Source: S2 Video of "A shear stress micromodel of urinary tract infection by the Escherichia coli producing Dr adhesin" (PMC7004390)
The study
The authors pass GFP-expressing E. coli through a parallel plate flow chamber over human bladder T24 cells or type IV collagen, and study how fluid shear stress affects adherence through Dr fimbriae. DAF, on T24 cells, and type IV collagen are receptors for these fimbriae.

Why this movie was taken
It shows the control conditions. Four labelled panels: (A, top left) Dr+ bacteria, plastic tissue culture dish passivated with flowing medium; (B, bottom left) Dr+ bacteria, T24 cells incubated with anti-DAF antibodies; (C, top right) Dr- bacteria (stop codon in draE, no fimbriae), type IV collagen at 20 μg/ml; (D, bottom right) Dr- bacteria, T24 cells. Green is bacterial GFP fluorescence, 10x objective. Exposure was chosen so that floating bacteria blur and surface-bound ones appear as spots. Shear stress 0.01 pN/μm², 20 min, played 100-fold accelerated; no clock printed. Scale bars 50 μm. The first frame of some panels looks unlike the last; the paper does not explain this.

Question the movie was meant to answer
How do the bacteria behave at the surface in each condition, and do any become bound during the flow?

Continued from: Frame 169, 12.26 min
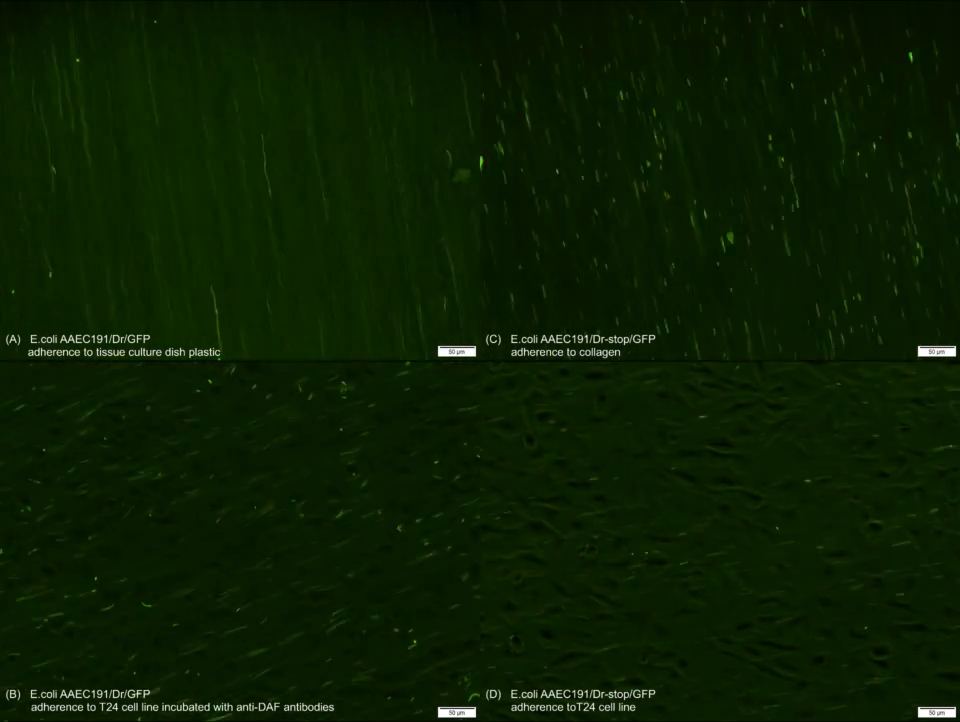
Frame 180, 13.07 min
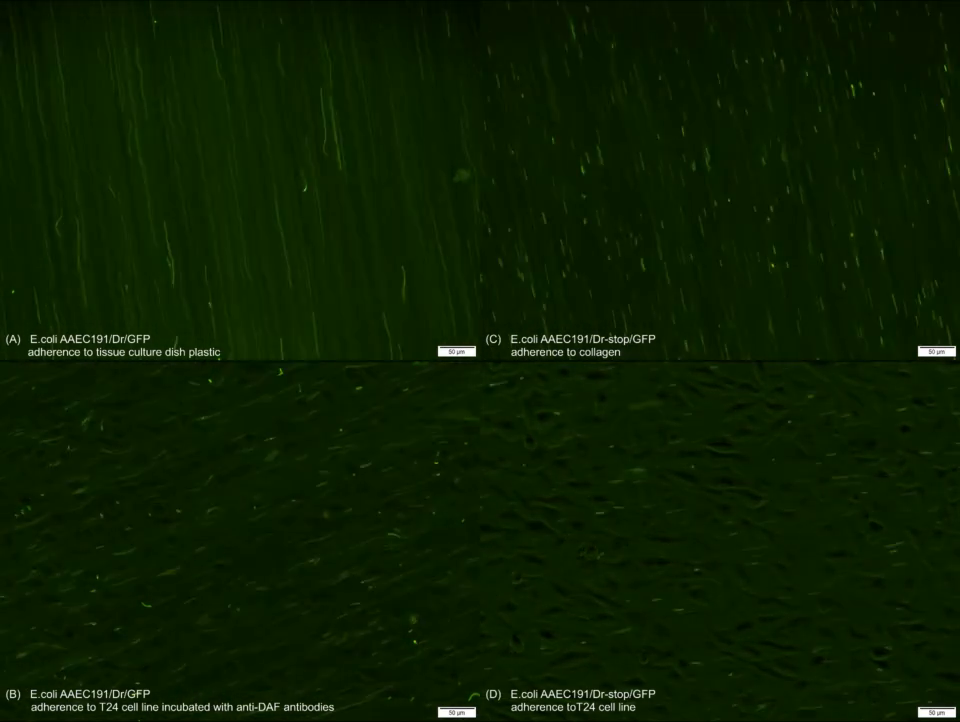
The Dr+ bacteria held on antibody-treated T24 cells stay put while the rest are carried past, so the DAF block is strong but not complete. About twenty-five compact spots, short rods and the long body at the downstream edge now keep their places while the traces around them change, as expected for firm attachment; at least two of them are new at about 12.8–12.9 min. The cause could be leftover unblocked DAF, another receptor or nonspecific contact; DraE also recognises members of the CEA family (PMC2685729), which anti-DAF antibodies would not cover, but these frames cannot tell which is involved.

Over T24 cells, most of the compact Dr- bacteria seen at 12.26 min are gone by 13.07, favouring slow passage or brief contact over binding. A brighter streak at 12.77 min also leaves. On collagen, the large clumps have moved on and Dr- bacteria still do not accumulate. On plastic, the three fixed spots hold; a bright bacterium at 13.07 min is new, so its attachment cannot be judged.

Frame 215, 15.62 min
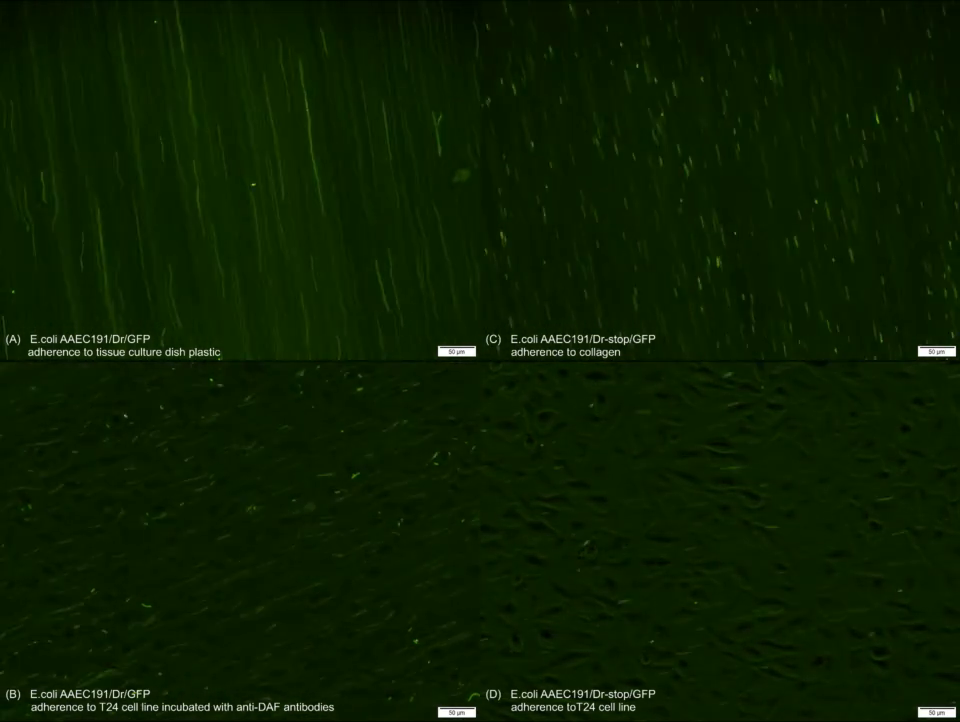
The Dr+ bacteria held on antibody-treated T24 cells now level off at slightly under thirty, although hundreds keep passing. A few arrive between 13.4 and 15.5 min and a similar number leave, so slow capture is nearly balanced by loss. One of those lost, near 13.4 min, had been held since about 3.9 min and had crept roughly 15 µm along the flow, as if its bonds broke and re-formed. The curved rod and the long body at the downstream edge keep their places. Not every compact fleck is bound: a bright one near the border of the view at 13.07 is gone by 13.50.

Over untreated T24 cells, two Dr- bacteria now arrest. One stops at 13.57 min and is gone just after 15.18; the other stops at 13.72 and still holds at 15.62. Without fimbriae, these are probably rare nonspecific contacts. Many other streaks pass unheld.

On plastic, the bright bacterium from 13.07 has left by 13.50, so it was not durably attached; the three fixed spots hold. Dr- bacteria cross collagen without accumulating.

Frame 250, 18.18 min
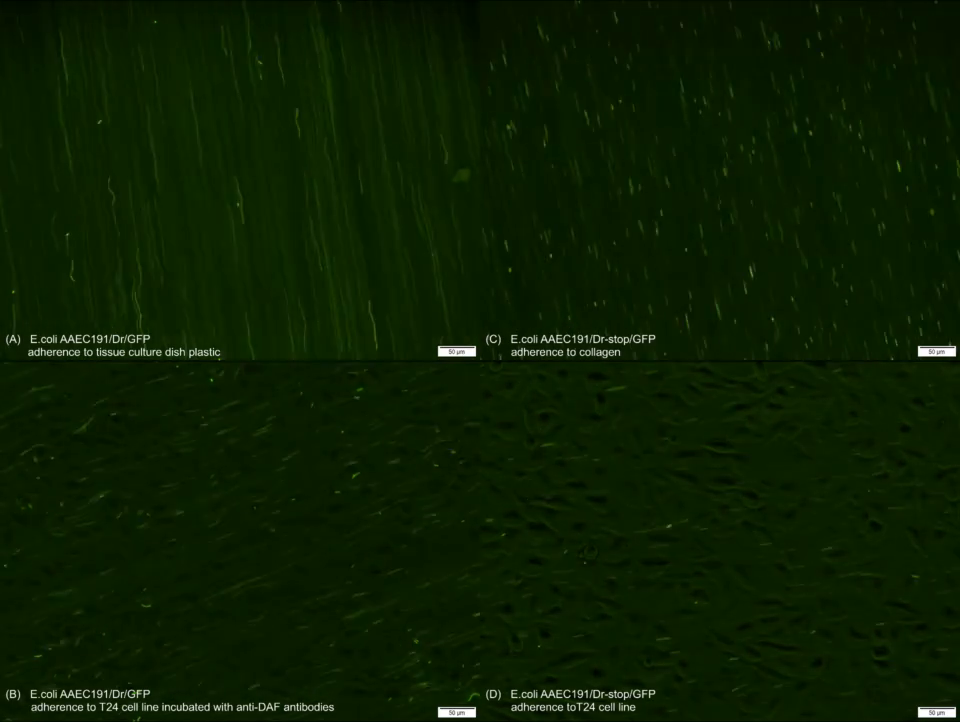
The antibody-treated T24 cells still hold slightly under thirty Dr+ bacteria while most are carried past, so the DAF block is not gradually giving way. The population is stable by exchange: a few bacteria newly stop between 15.7 and 17.2 min, including a second short curved rod at 16.72, while several others held at 15.62 are lost by 16.5. The first curved rod, in place since about 4.0 min, and the long body at the downstream edge stay. Each of these contacts could be leftover DAF binding or nonspecific attachment.

On plastic, the bright bacterium seen at 15.62 min is gone by 16.06, and another at 17.30 is gone by 17.74, again favouring brief contact. The three fixed spots hold throughout, supporting rare durable nonspecific attachment. Distinct streaks become sparse at 16.06 and 17.74 min and return each time, probably reflecting fluctuating flow or supply.

Dr- bacteria cross collagen without accumulating. Over T24 cells, they pass as scattered short streaks, and only the single one captured at 13.72 min remains held, so fimbria-independent attachment is very rare.

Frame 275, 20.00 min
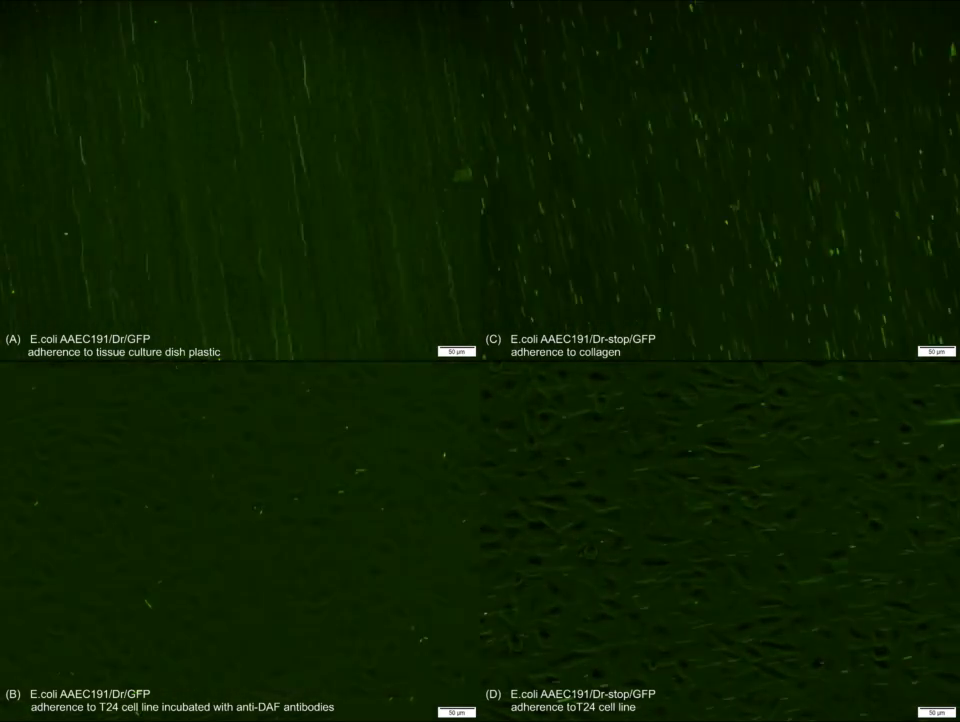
Faster flow probably now tests the bonds of the Dr+ bacteria on antibody-treated T24 cells, and about half of them fail. Passing streaks are dense through 19.42 min and gone by 19.71, while the overall haze brightens, as if passing bacteria are smeared out by speed rather than absent. Some thirty held bodies are exposed at first; about sixteen remain at 20.00 min. Several bright ones vanish together between 19.64 and 19.71, and the long body at the downstream edge is last seen at 19.85. Among the survivors, a few shift some 5 µm downstream. The curved rod held since about 4.0 min swings to a new angle by 19.71, as if pivoting on a tether at one end, and another rod turns by 20.00. The DAF block thus leaves few contacts, many of them reversible under load.

On plastic, three fixed spots hold while other Dr+ bacteria stream past. Dr- bacteria and clumps keep changing position over collagen. Over T24 cells, more Dr- streaks pass at 20.00 and the single captured bacterium stays. Substantial retention therefore develops in none of these controls.

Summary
Dr fimbriae present DraE, which lets E. coli grip DAF on bladder cells or type IV collagen against flow. Each control removes one partner of that bond, and in all four nearly every bacterium is carried past. On passivated plastic, Dr+ bacteria begin as many sharp spots (0.00 min) but stream away by 0.66 min as flow rises, so most had only settled; two to three fixed spots are present at any time afterwards. Over antibody-treated T24 cells, Dr+ bacteria first pass singly (1.17 min), then in fluctuating waves. From 3.94 min a few are captured; the held number climbs to about fifteen at 7.15 min, twenty at 9.71 and slightly under thirty from about 13 min, where it levels off. At 19.6–20.0 min, probably under faster flow, about half of these are lost. Dr- bacteria cross collagen throughout without build-up. The Dr-/T24 panel is unreadable until 0.73 min; encounters stay sparse until about 7 min, and only two later bacteria are seen to arrest for more than a minute. Changing trace lengths suggest that flow speed near the surface varied, though depth and supply may contribute.

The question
Bacteria in every condition mostly pass unbound, but retention is not zero. Dr+ bacteria on antibody-treated T24 cells form a small, slowly gained population, about thirty in the field. On plastic, two spots are attached from the start, one of them lost at 4.8 min, and two more attach during flow (2.26 and 7.08 min). One Dr- bacterium stays on T24 cells from 13.72 min to the end, another for about 1.6 min. No lasting capture of Dr- bacteria on collagen was found. For scale, the same paper's companion movies at the same shear stress show about 700 held Dr+ spots on untreated T24 cells by 20 min and nearly 400 on the 20 μg/ml collagen coating by 16 min. Removing either partner therefore cuts retention by well over tenfold, which supports DraE–receptor dependence, though supply differs between experiments and is not measured here.

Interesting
1. The held number on antibody-treated T24 cells rises from 4 to 13 min, then levels off while bacteria keep passing. Either the few unblocked DAF sites fill up, or capture and loss come into balance; losses and new arrivals between 13 and 18 min favour balance. Good confidence in the plateau, low in its cause; varying antibody dose and bacterial supply would separate these.

2. Elongated Dr+ bodies hold for a long time on the same layer. A 10–15 µm curved rod stays from 4.01 min, then swings to a new angle at 19.71 without leaving; a body more than about 20 µm long stays from 10.95 until 19.85. Chains or filamentous cells might hold by several weak contacts, some failing under greater drag. The long stays are certain, the mechanism is not; membrane staining, and comparing detachment of filamentous and normal cells with and without draE, would test it.

3. Dr+ traces over plastic are often wavy, while Dr- traces over collagen look straighter. Swimming, tumbling or fimbria–surface contact could cause this. Low confidence, because speed, depth and surface differ too; nonmotile Dr+ and Dr- strains on the same surface at matched flow would separate these.

